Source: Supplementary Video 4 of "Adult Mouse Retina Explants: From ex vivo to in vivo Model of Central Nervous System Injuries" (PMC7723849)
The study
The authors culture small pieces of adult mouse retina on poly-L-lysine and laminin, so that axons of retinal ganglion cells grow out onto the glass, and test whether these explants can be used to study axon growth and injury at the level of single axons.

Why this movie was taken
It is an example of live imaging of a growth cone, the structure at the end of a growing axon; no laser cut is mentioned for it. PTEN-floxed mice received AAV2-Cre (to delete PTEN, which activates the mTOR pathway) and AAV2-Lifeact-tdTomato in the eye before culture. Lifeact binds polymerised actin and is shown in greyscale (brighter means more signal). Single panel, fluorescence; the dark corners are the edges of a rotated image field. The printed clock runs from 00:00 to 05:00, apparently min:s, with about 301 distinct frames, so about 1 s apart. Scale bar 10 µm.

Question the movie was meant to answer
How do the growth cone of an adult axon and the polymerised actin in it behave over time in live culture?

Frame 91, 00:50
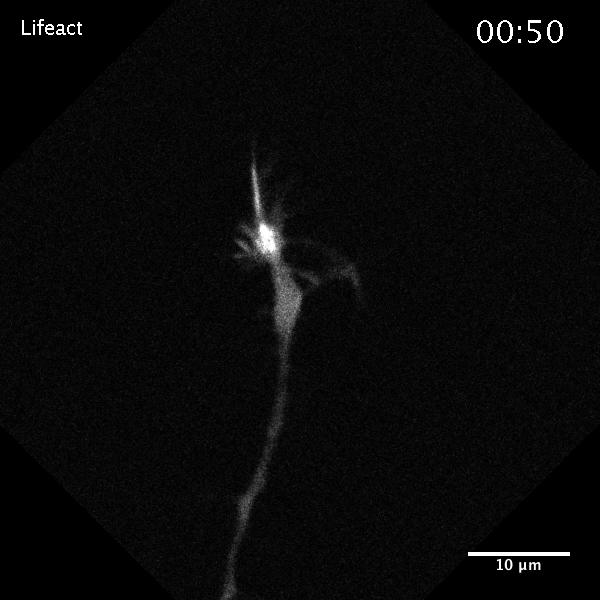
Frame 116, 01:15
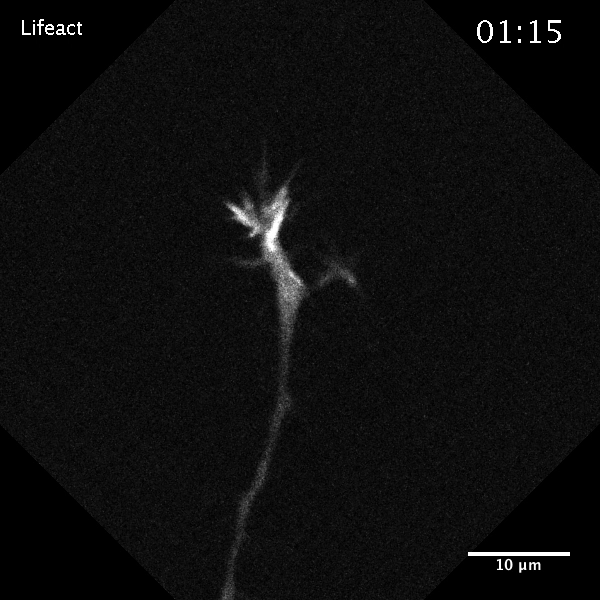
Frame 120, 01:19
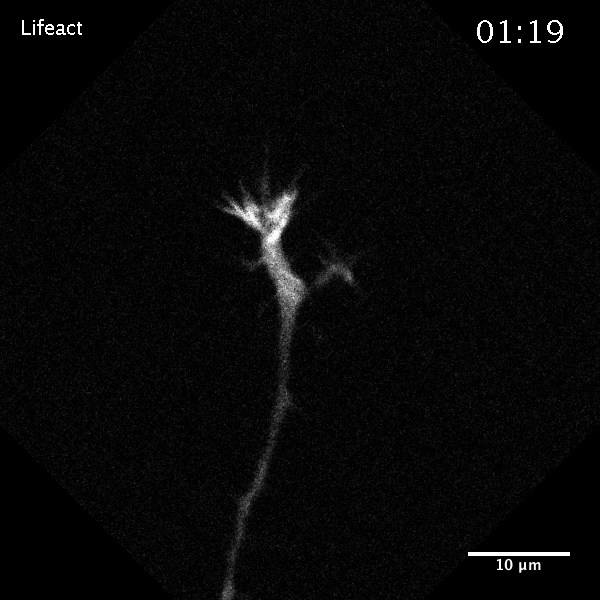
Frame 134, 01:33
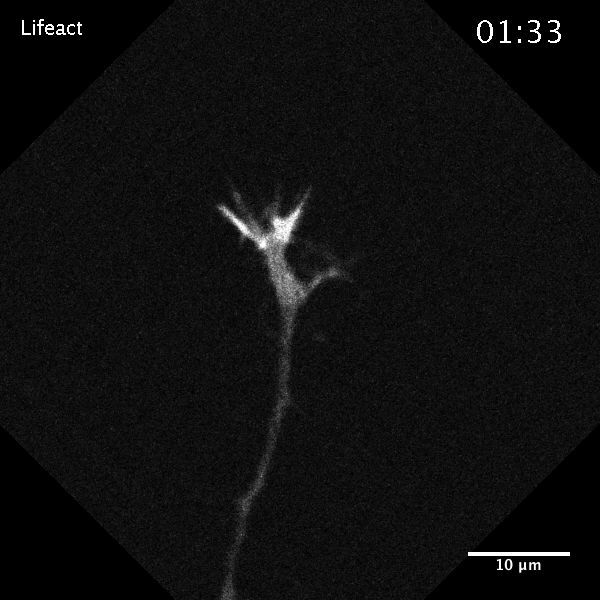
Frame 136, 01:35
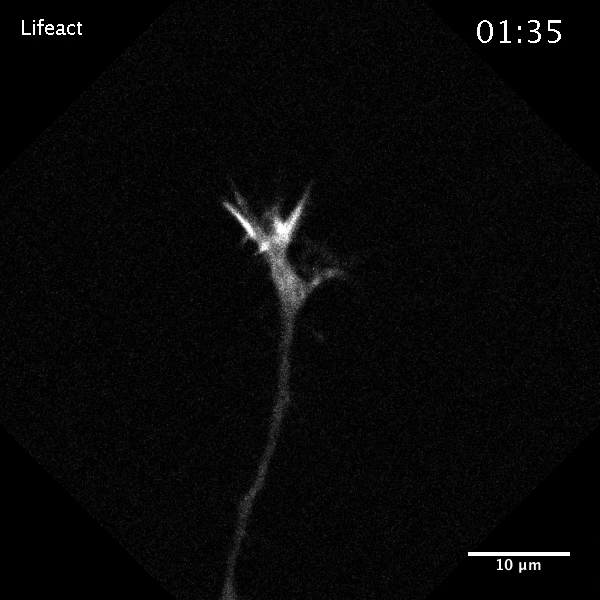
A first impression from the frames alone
Possible slow actin cycle: condense into a node, discharge rearward, reopen the fan. Seen: a compact Lifeact node forms at the fan base at about 00:50, 02:09, 03:09 and 04:04-04:08. Roughly 8-13 s later its signal is a streak or spread lying farther back: along the neck at 01:00, through the body at 02:17-02:24, along the body at 03:17, in the neck at 04:17. New or wider front structures usually follow (01:08-01:19, 02:24-02:31, 03:17-03:26, 04:34-05:00). Node spacing is about 80, 60 and 55-60 s. Inference: this resembles a contractile relaxation oscillator or a load-and-slip clutch, in which crosslinked actin builds up tension, slips back and frees the edge to reassemble. The notes describe each step separately and do not test for recurrence. With only four cycles picked from remodelling that never stops, regularity could be chance, and nodes may be partly tilted bundles.

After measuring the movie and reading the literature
Actin bundles fold inward, without a regular rhythm
In one filmed nerve tip, bright actin clumps form when finger-like protrusions fold inward, and two of the four clumps clearly moved back into the stalk, but no regular cycle could be detected.

A growth cone explores with filopodia, each filled with an actin bundle. The first reader saw bright actin nodes form at the base of the fan about once a minute, discharge rearward and let the fan reopen, and suggested a tension-driven oscillator.

The tests went against the oscillator. None of six measures is periodic above surrogate noise (compactness p=0.24), three further peaks lie outside the cited ones, intervals range from 24 to 65 s, and neither fan area nor body signal follows nodes beyond chance. A periodogram peak at 60 s is a hint (p=0.08). The test would find a rhythm as strong as the noise in 81% of trials but one half as strong in only 17%, and five minutes holds four or five periods. Tension, adhesion and myosin cannot be read here at all.

The events are partly there. All four nodes are visible, but only two, near 00:50 and 02:09, are outstandingly compact. Clear rearward movement follows two of four. At 01:00 a thin streak lengthens down the neck edge at about 0.8-1.1 µm/s for 3 s while most of the node stays. At 04:17 the whole bright mass moves into the neck, then the body. An automatic search finds these two at most thresholds, and never nodes 2 and 3, but also finds other advances that depend on threshold. Brightness appears rescaled in each frame, so only shapes were used.

Three of four nodes are preceded by visible folding, merging or shortening of bundles: a kinked stub that merges, a shortened filopodium with a folded bundle, and a right-hand filopodium folding on itself. Node 2 shows no fold.

DIC Video 1 is free of Lifeact and of fluorescence scaling. There, bright material gathers at the fan base and within seconds a straight rod lies along the neck. One such event was found in 506 s. Both films may show the same axon, so this may be one cell, not two.

The best explanation is irregular folding, merging and occasional internalisation of filopodial bundles; what pulls them is untested, and bundles tilting into focus may contribute. Folding with later partial recovery is published in LifeAct-labelled NG108-15 cells (PMC3705140), and kinking of bundles in hippocampal cones (PMC9068697). The source paper, with all figures opened, reports none of this. What may be left is fast movement of a bundle along the neck, in two of four events of one axon. Z-stacks with a membrane and a myosin marker would test it.

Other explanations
1. Contractile relaxation oscillator or load-and-slip clutch of about 60-80 s: about 5%. For: four events by eye, periodogram p=0.08, and a published mean period of 86.5 s for growth-cone edge cycles. Against: 0 of 6 measures periodic, 3 uncited peaks, no significant coupling to the front, rearward advance in only 2 of 4, one rod in 506 s of DIC. Weak rhythm not excluded. Tension, slip and clutch were not measurable.

2. Out-of-plane bundles or ruffles falling into focus, nodes being projections: about 15% as the main cause, and probably a part. For: bright DIC ruffles at the fan base and a bright spot in Lifeact frames 52-60 that becomes a line by frame 62-64. Against: the node 1 streak lengthens frame by frame from the node end, which a tilt could still partly imitate. Needs a z-stack.

3. Display scaling or saturation alone: below 5%. Scaling is real, but positions within a frame survive it and a similar event is seen in DIC.

4. Ordinary continuous retrograde flow: contributes, but a streak front at about 0.8-1.1 µm/s is faster than usual flow of order 0.1 µm/s (the latter is established knowledge, not measured here).

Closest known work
Nearest: PMC3705140 (opened, passages), mCherry-LifeAct in NG108-15 growth cones. Same: filopodia merge, kink and fold onto the central domain ('fold collapse'), central domain stays attached, and in three recovering cases new filopodia and a small lamellipodium re-emerge. Differs: cell line, about 6 min (400 s), folded actin forms a cage around the central domain. Left as new: at most the seconds-long movement of a bundle along the neck, seen in 2 of 4 events in one adult axon.

PMC9068697 (opened, passages): tdTomato-Lifeact and cofilin in rat hippocampal growth cones; bundles kink, bend and break, mostly near the cofilin-rich base. Same: kinking behind the veil. Differs: no neck discharge in the passages read.

PMC8960877 (opened, passages): filopodia twist, buckle, coil and shorten, mainly in non-neuronal cells.

PMC4713067 (opened, passages): DRG lamellipodia protrude and retract with a mean period of 86.5 s; edge motion, not nodes.

PMC5741660 (abstract only): actin waves travel from neurite base to tip with transient myosin II-dependent retraction; opposite direction.

PMC9016625 (abstract only): filopodial bundles end deep within the growth cone interior.

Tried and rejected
Axis kymograph normalised to the shaft: separate ridges, no regular comb. Autocorrelation of six measures, periodogram, peak intervals at five prominence thresholds, cross-correlation with circular-shift null, event-aligned change against random times, injected-rhythm control: none supports a cycle. Automatic rearward-advance search: supports nodes 1 and 4 only and is not specific; the first version missed node 4. Streak speed with five thresholds: three agree on 0.8-1.1 µm/s, two fail to resolve it. Video 1: DIC fan-area autocorrelation is highest at the shortest tested lag (40 s, p=0.08) on a slow rise and fall, DIC compactness p=0.93; both are coarse. Neck-brightness search found one event (frame 105, 5.2 MAD). The difference profile in Video 1 shows the change along the neck in frames 102-106, but its far end stays changed afterwards, so no rod speed is given. Same-axon identity of Videos 1 and 4: bulge, side loop and fan match by eye (both bars 102 px); suggestive, unproved.

